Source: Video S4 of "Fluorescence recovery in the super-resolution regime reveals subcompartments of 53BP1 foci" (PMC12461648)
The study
The authors combine fluorescence recovery after photobleaching (FRAP) with lattice structured illumination microscopy in living human hTERT-RPE1 cells, to follow the DNA repair protein 53BP1 in its nuclear foci. The endogenous TP53BP1 gene carries a C-terminal EGFP tag, inserted by CRISPR-Cas9.

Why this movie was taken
It is the example of a focus chosen because it looked like a compact spot before bleaching, in cells not treated with aphidicolin. Green is 53BP1-EGFP. The red arrow marks the bleached focus. A title card introduces part 4A, the widefield unprocessed version; part 4B is the diSIM-processed version (about 60 nm lateral resolution) and probably follows it in the same file. The focus was bleached at 5 s with a 473 nm laser (methods: full power, 0.5 s). Images were taken about every 5 s as z stacks; a clock in seconds is printed. Scale bar 10 µm.

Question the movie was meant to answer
How does the 53BP1-EGFP signal in the marked focus behave after bleaching, in space and in time, and does it look the same with and without diSIM processing?

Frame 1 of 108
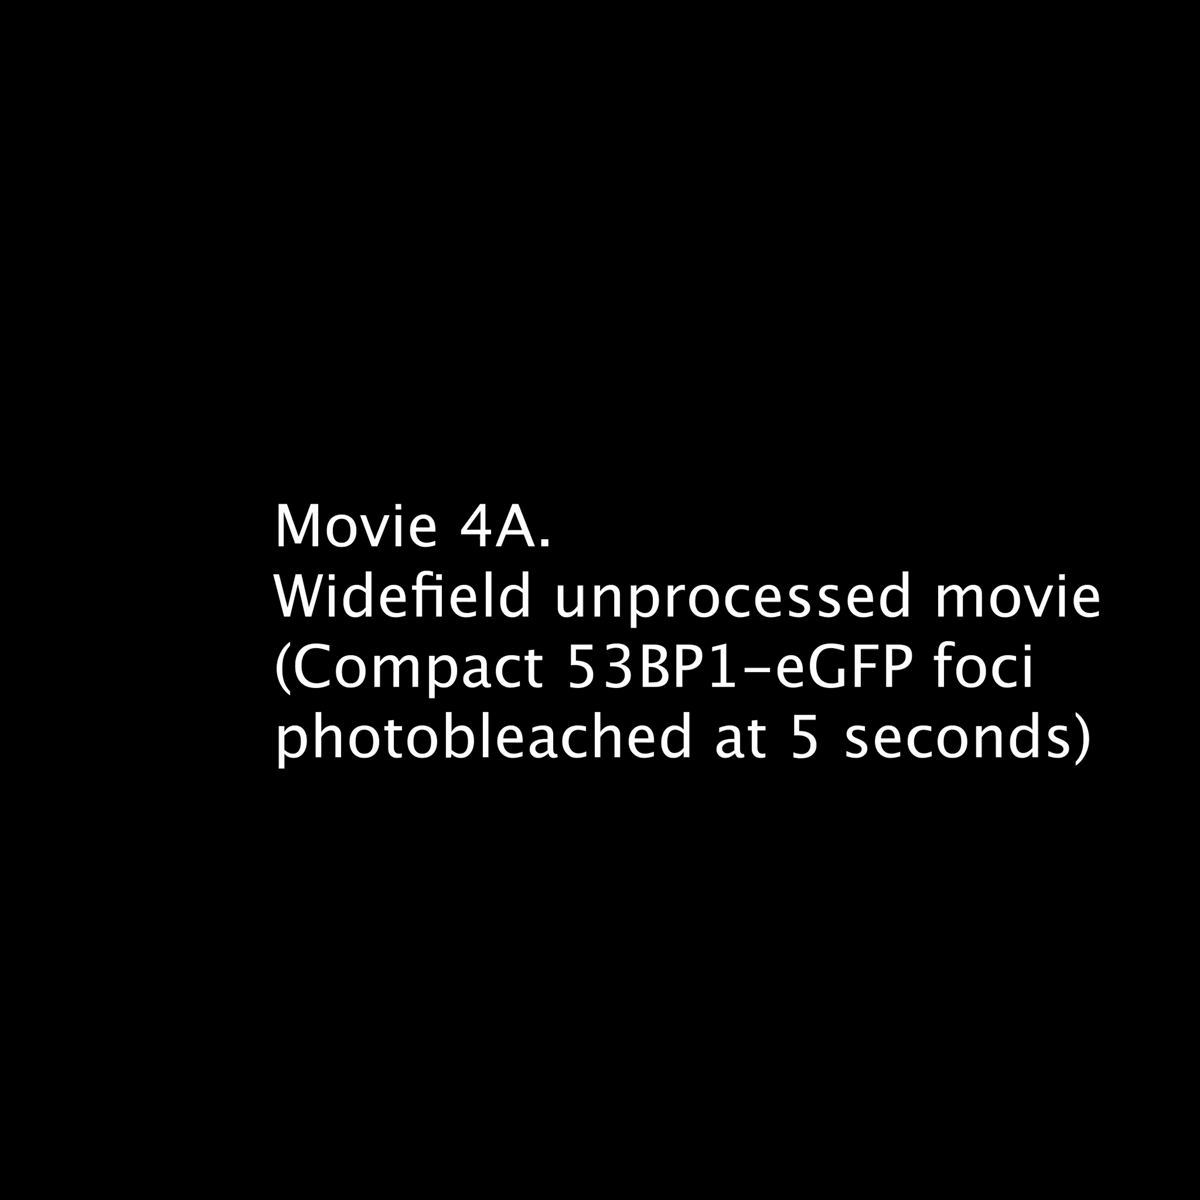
The system is the nucleus of a living RPE1 cell, where 53BP1 divides between a mobile nucleoplasmic pool and foci on chromatin flanking DNA breaks. From other work, ATM signalling through MDC1, RNF8 and RNF168 ubiquitylates H2A at K15. 53BP1 reads that mark together with H4K20me2, oligomerises, and recruits partners such as RIF1 and shieldin that limit end resection and favour end joining. Without aphidicolin, a compact focus probably marks spontaneous damage, or in G1 a 53BP1 body around a lesion inherited from incomplete replication. Because EGFP sits on the endogenous protein, its signal reports 53BP1 at near-native levels.

The bleach destroys EGFP fluorescence but should leave the 53BP1 in place, so returning signal would mean that unbleached molecules have arrived and replaced dark ones. The rate reflects diffusion and binding turnover; a persistent deficit would suggest stably held protein or a depleted fluorescent pool. Where signal returns first could show whether the focus exchanges uniformly or contains subdomains with different binding, which widefield blur may hide.

No cell is visible yet: the frame is only the title card, announcing the widefield series and a bleach at 5 s. The card calls the focus compact, but its structure and dynamics remain to be seen.

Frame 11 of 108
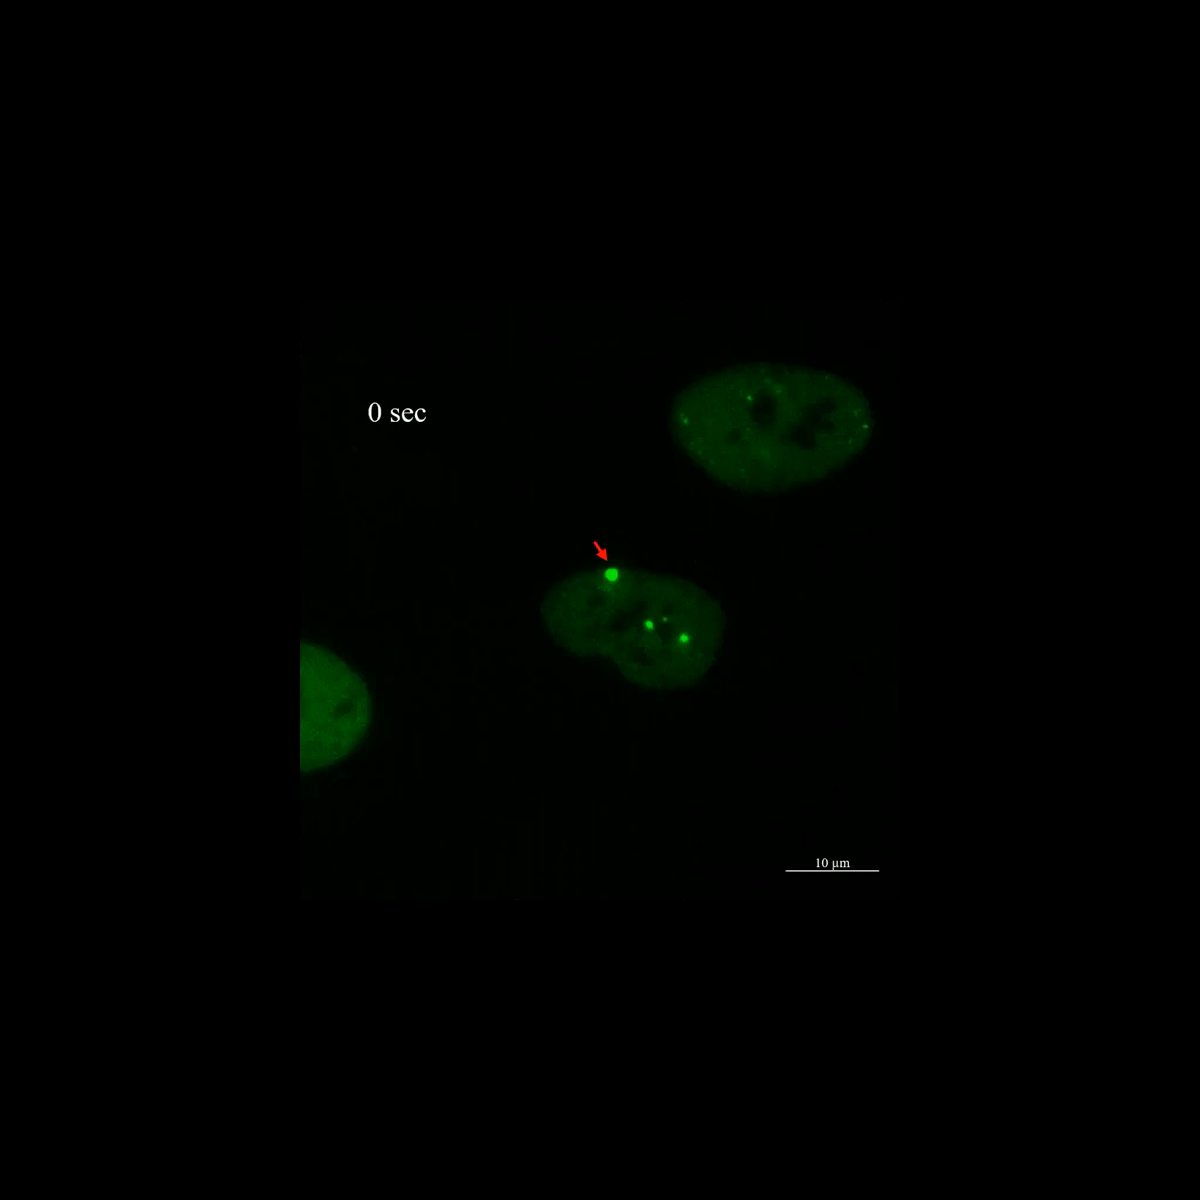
Before the bleach, the target nucleus has concentrated 53BP1 into a few chromatin sites while the rest stays diffuse in the nucleoplasm. The clock reads 0 s, so this is the steady state against which recovery will be judged. The marked focus, roughly 1.3 µm across, sits at the nuclear edge and looks round and uniform, but its signal is clipped at the display maximum, so its true starting level is higher and internal structure could be hidden. A weak shoulder on its inner side hints at more 53BP1 close by. Two smaller foci and a faint one lie deeper, beside dark regions that are probably nucleoli, which exclude 53BP1. These unbleached foci can serve as internal controls for imaging fade and loss of the shared pool.

Few, large foci fit G1 53BP1 bodies, but without a cell-cycle marker this is a guess. One neighbouring nucleus has many tiny puncta over a nucleoplasm about as bright as the target's; the other is mostly diffuse and nearly twice as bright. 53BP1 organisation therefore differs between cells, and the target's free pool is modest rather than unusually small, though it could still limit recovery.

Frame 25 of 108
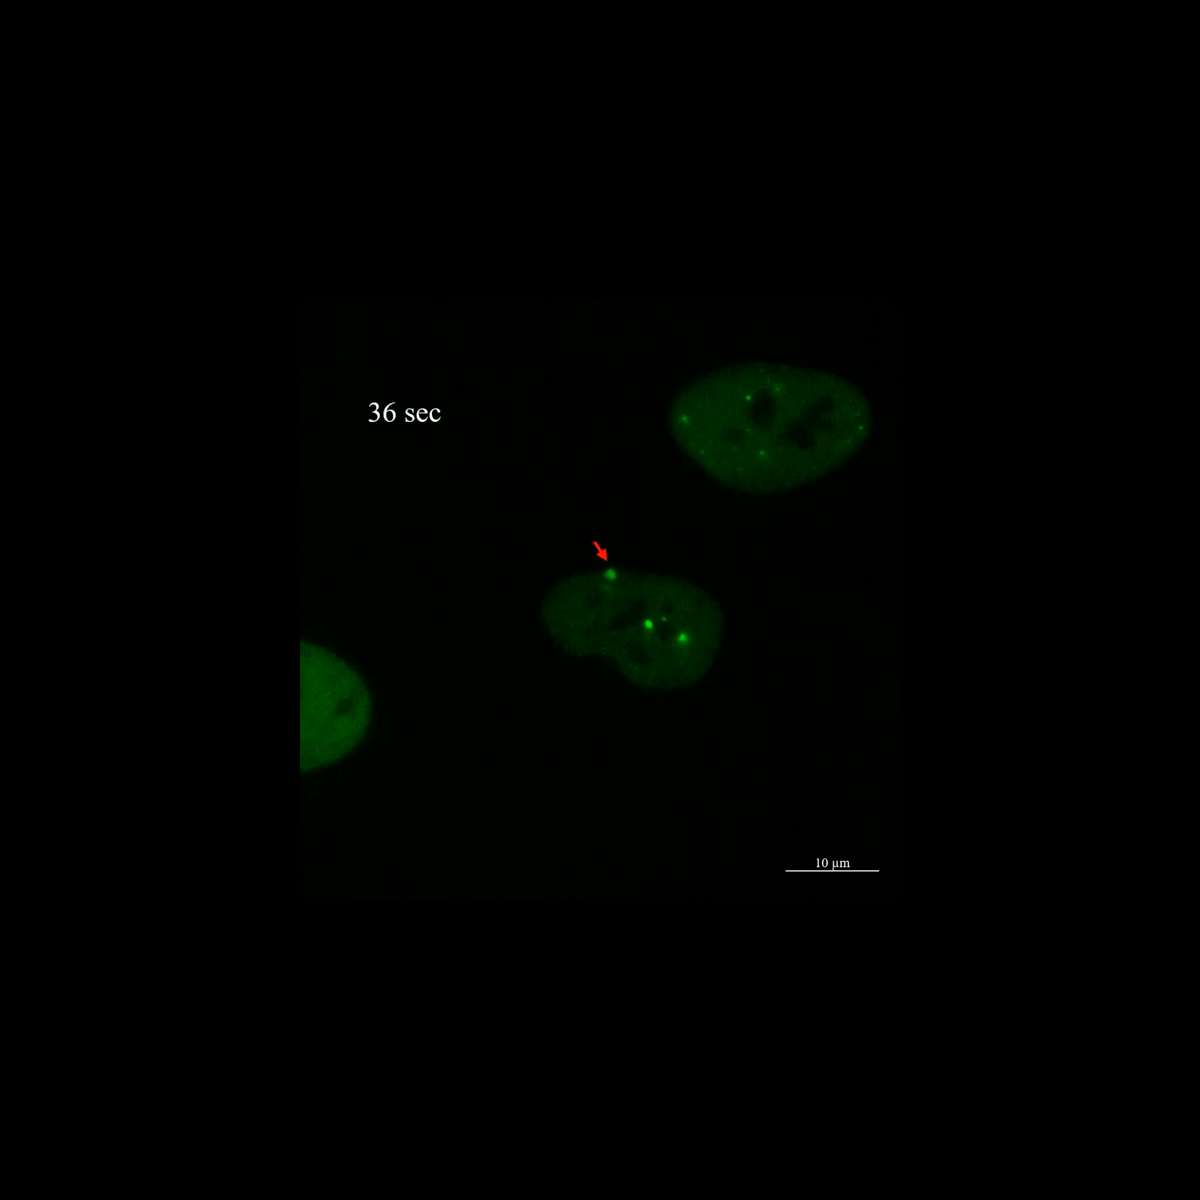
The focus is exchanging 53BP1 with the nucleoplasm: fluorescent molecules are replacing bleached ones at a chromatin platform that stayed in place. At 5 s the bleach had erased the focus and the nucleoplasm around it, leaving a dark notch about 4 µm long at the nuclear edge. By 10 s this notch was about two-thirds refilled, with only a trace of the focus. A distinct spot was back at the same site by 15 s and brightens steadily to 36 s, when it reaches at most about 45% of its starting brightness, an upper limit because the starting signal was clipped.

The two speeds suggest that free 53BP1 diffuses in within seconds, while the focus refills more slowly because new molecules must wait for bound, dark ones to leave. Return to the same spot fits persistent histone marks and scaffold. The spot keeps a nearly constant width of about 0.9 µm as it brightens, so it shows no sign of filling from one part outward at this resolution; its larger size before the bleach is at least partly clipping.

The bleach also removed about a sixth of the nucleus's fluorescence, and the nucleoplasm far from the focus dimmed by roughly a tenth while the neighbours barely changed. This lost pool will lower the final recovery somewhat, but is too small to explain the present deficit, so incomplete turnover is likelier. A weak 53BP1 cluster just inward of the focus is now visible as a separate spot.

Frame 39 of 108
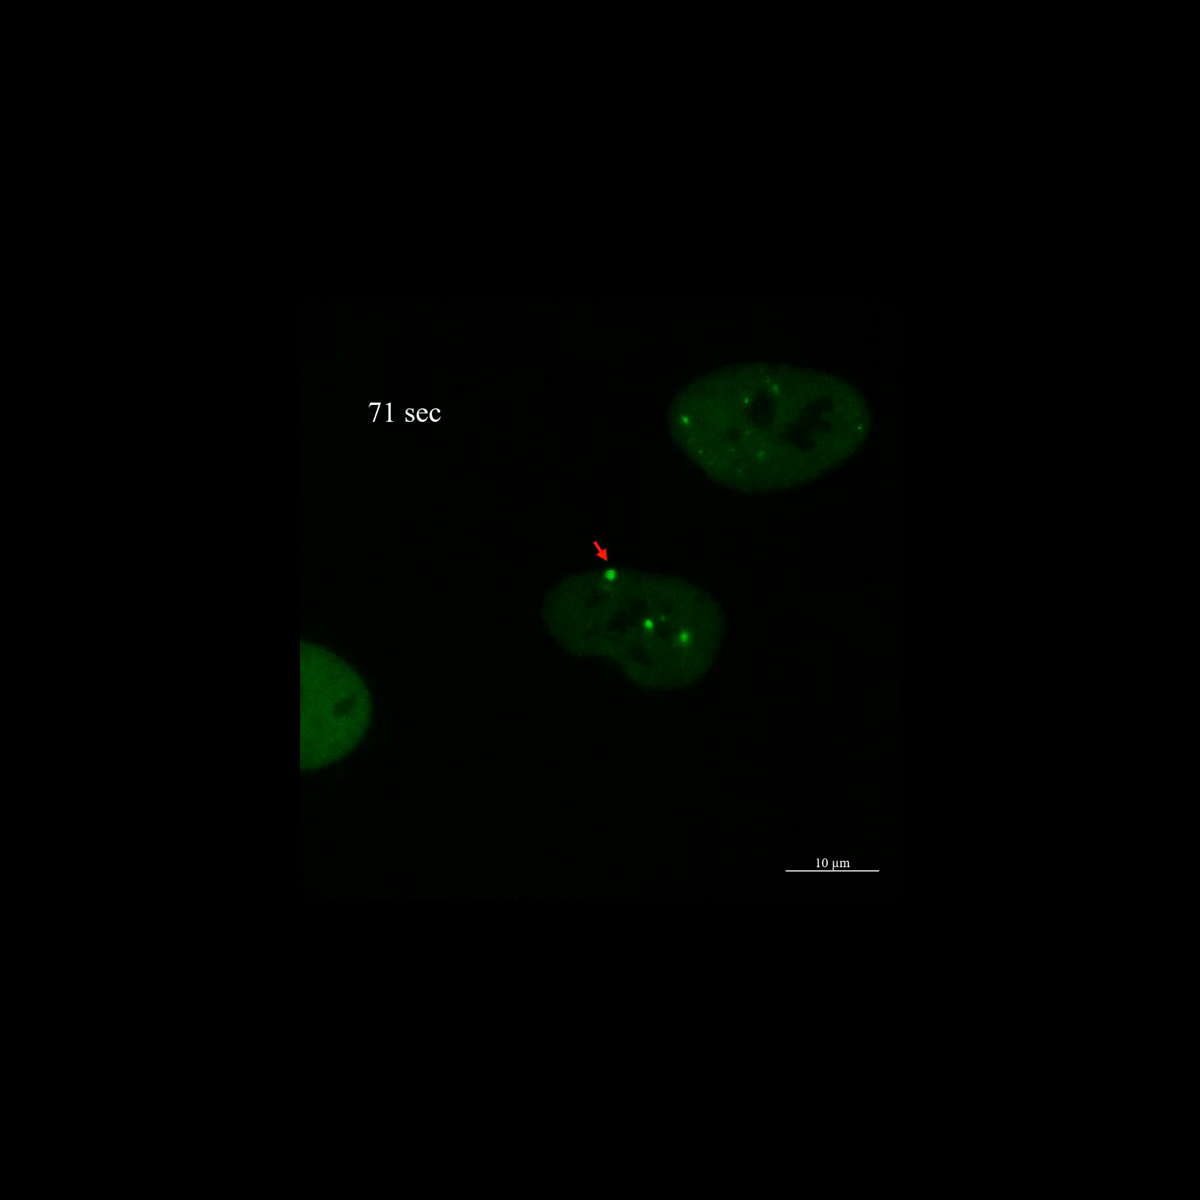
The marked focus keeps trading dark 53BP1 for fluorescent 53BP1, so much of the protein that looked missing at 36 s was waiting to turn over rather than permanently held. Its signal climbs gradually through 41 and 51 s, overtakes the dimmer of the two larger unbleached foci at about 56 to 61 s, and by 66 to 71 s peaks nearly as high as the brighter one, with little change over the last 5 s. Matching them is not full recovery, because it began far brighter than either: at 71 s it shows at most about 60% of its starting level. One unbleached focus stays level and the other dims slightly, which argues for local exchange rather than a nucleus-wide rise in 53BP1.

Because the nucleoplasm around the focus refilled within seconds, this slower climb, with a half-time of roughly 25 s after the bleach, is probably set by release and rebinding, with molecules staying bound for tens of seconds on average. Multivalent contacts with modified nucleosomes and other 53BP1 molecules could cause such retention. The focus remains compact and in place at almost constant width, so its binding platform persists and no order of filling is apparent in widefield. A stable fraction could still remain.

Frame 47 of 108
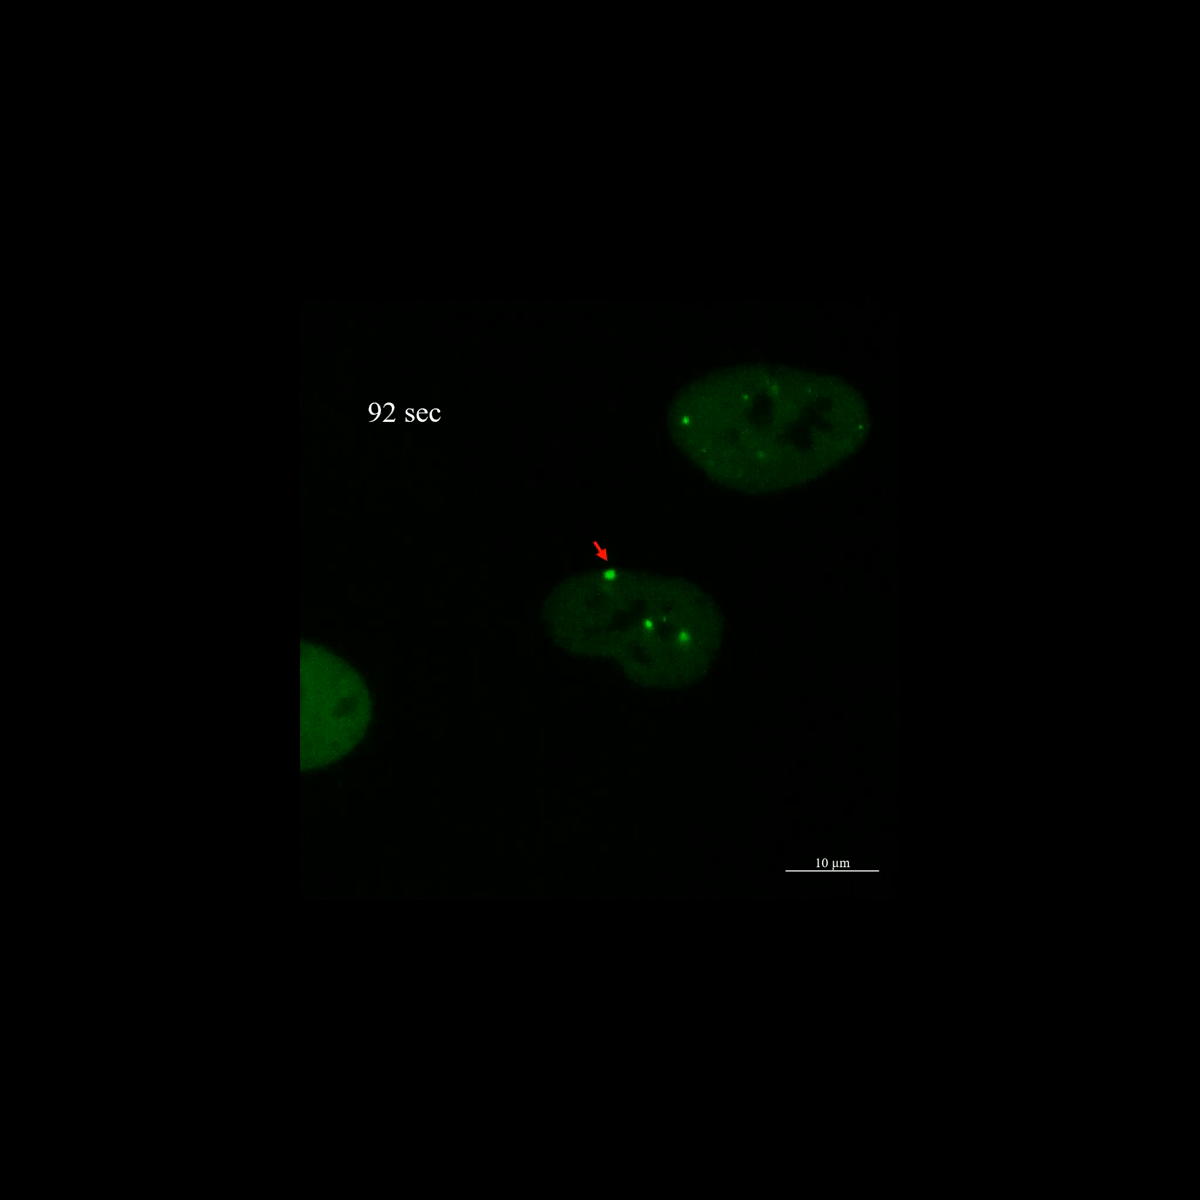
The marked focus is still gaining fluorescent 53BP1, but only slowly, so most of its exchangeable protein has probably already turned over. Between 71 and 92 s it brightens by only about 6%, reaching at most about two-thirds of its clipped starting level. Over the same time the two larger unbleached foci lose a few percent, as do the nucleoplasm and the neighbouring nuclei, so slight imaging fade hides part of the gain. A fast climb followed by a slow tail is what release and rebinding would give as few dark molecules remain to be replaced. A minority of more tightly held 53BP1 could also stretch out the tail.

The focus looks a little broader along the nuclear edge, but its width at half-height stays close to 1 µm, so the brighter spot merely shows more of its flanks. This fits refilling of the original chromatin domain, with neither spreading of 53BP1 nor late filling of its margins. The target nucleoplasm falls no more than that of neighbouring cells, which suggests that the free pool is not being visibly drained by the refilling focus.

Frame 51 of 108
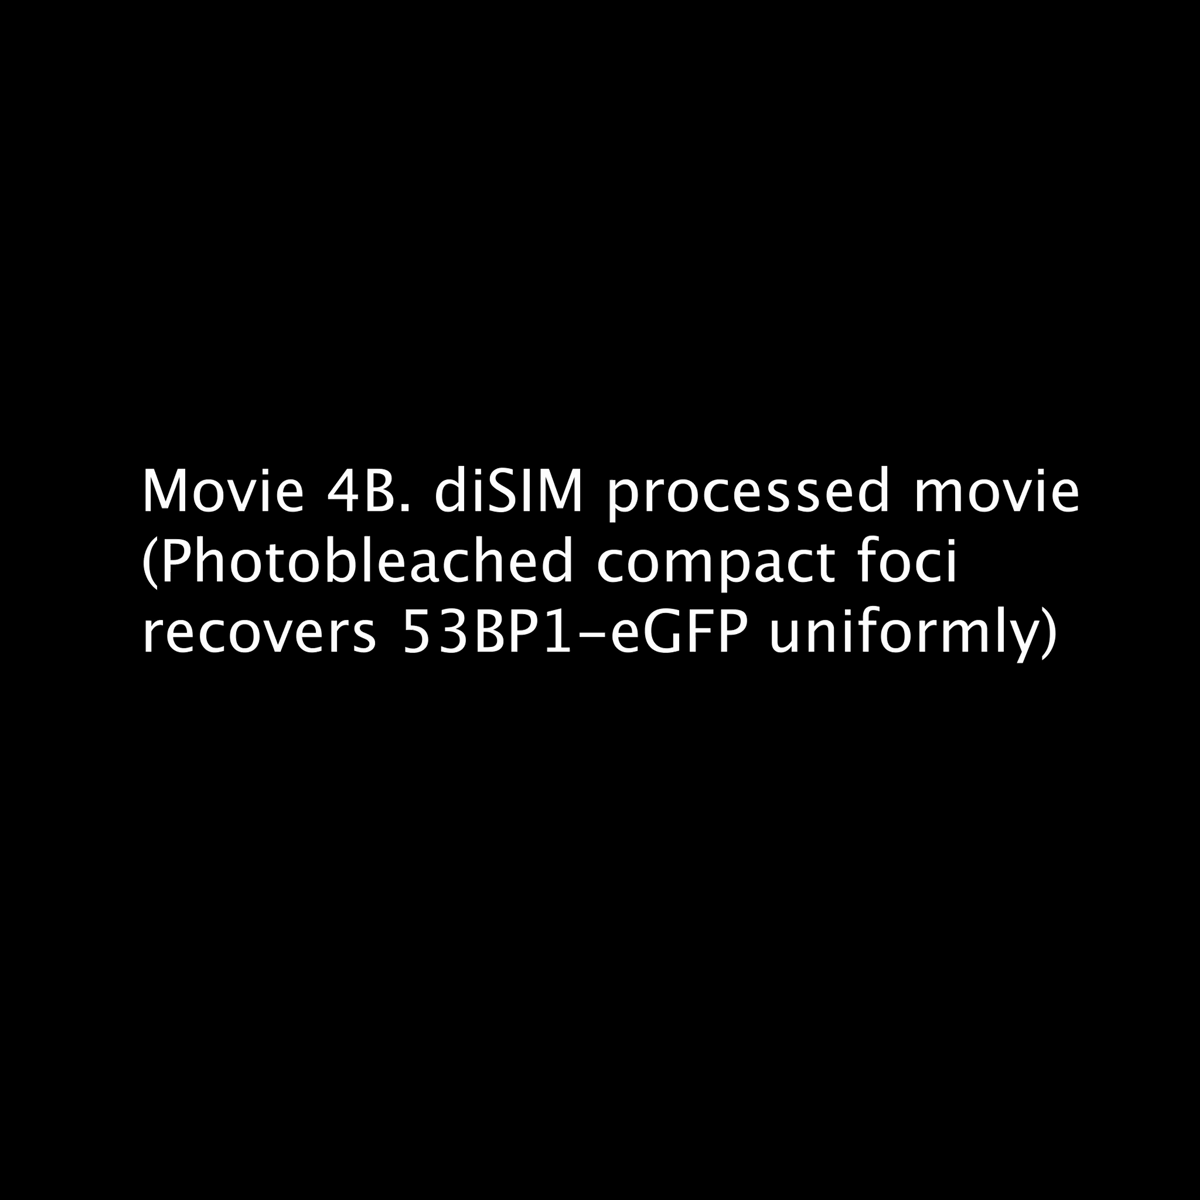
The focus had stopped changing measurably by the end of the widefield series: between 92 and 97 s its brightness is level, with no further broadening, before the title card for the diSIM version appears. Its 53BP1 turnover is therefore close to a plateau, with a visible shortfall from the starting level. The card says that compact foci recover uniformly, which is the authors' conclusion and still has to be checked in the images.

Uniform refilling would mean that 53BP1 reaches and leaves all resolvable parts of the focus at similar rates. That would fit the release-limited exchange suggested by the widefield series, because free protein probably crosses a focus of about 1 µm much faster than bound protein lets go. It would not prove chromatin binding alone, since classical FRAP does not separate clustered binding sites from a liquid-like condensate [PMC9758202]. Filling from the rim inward would instead point to hindered entry, and patches that stay dark to more stably held 53BP1. In fixed HeLa cells, STED has resolved radiation-induced 53BP1 foci into structures of about 130 nm [PMC5240115], so a spot that looks uniform in widefield could still contain them. Reconstruction can also distort weak signal, so the earliest dim frames need caution.

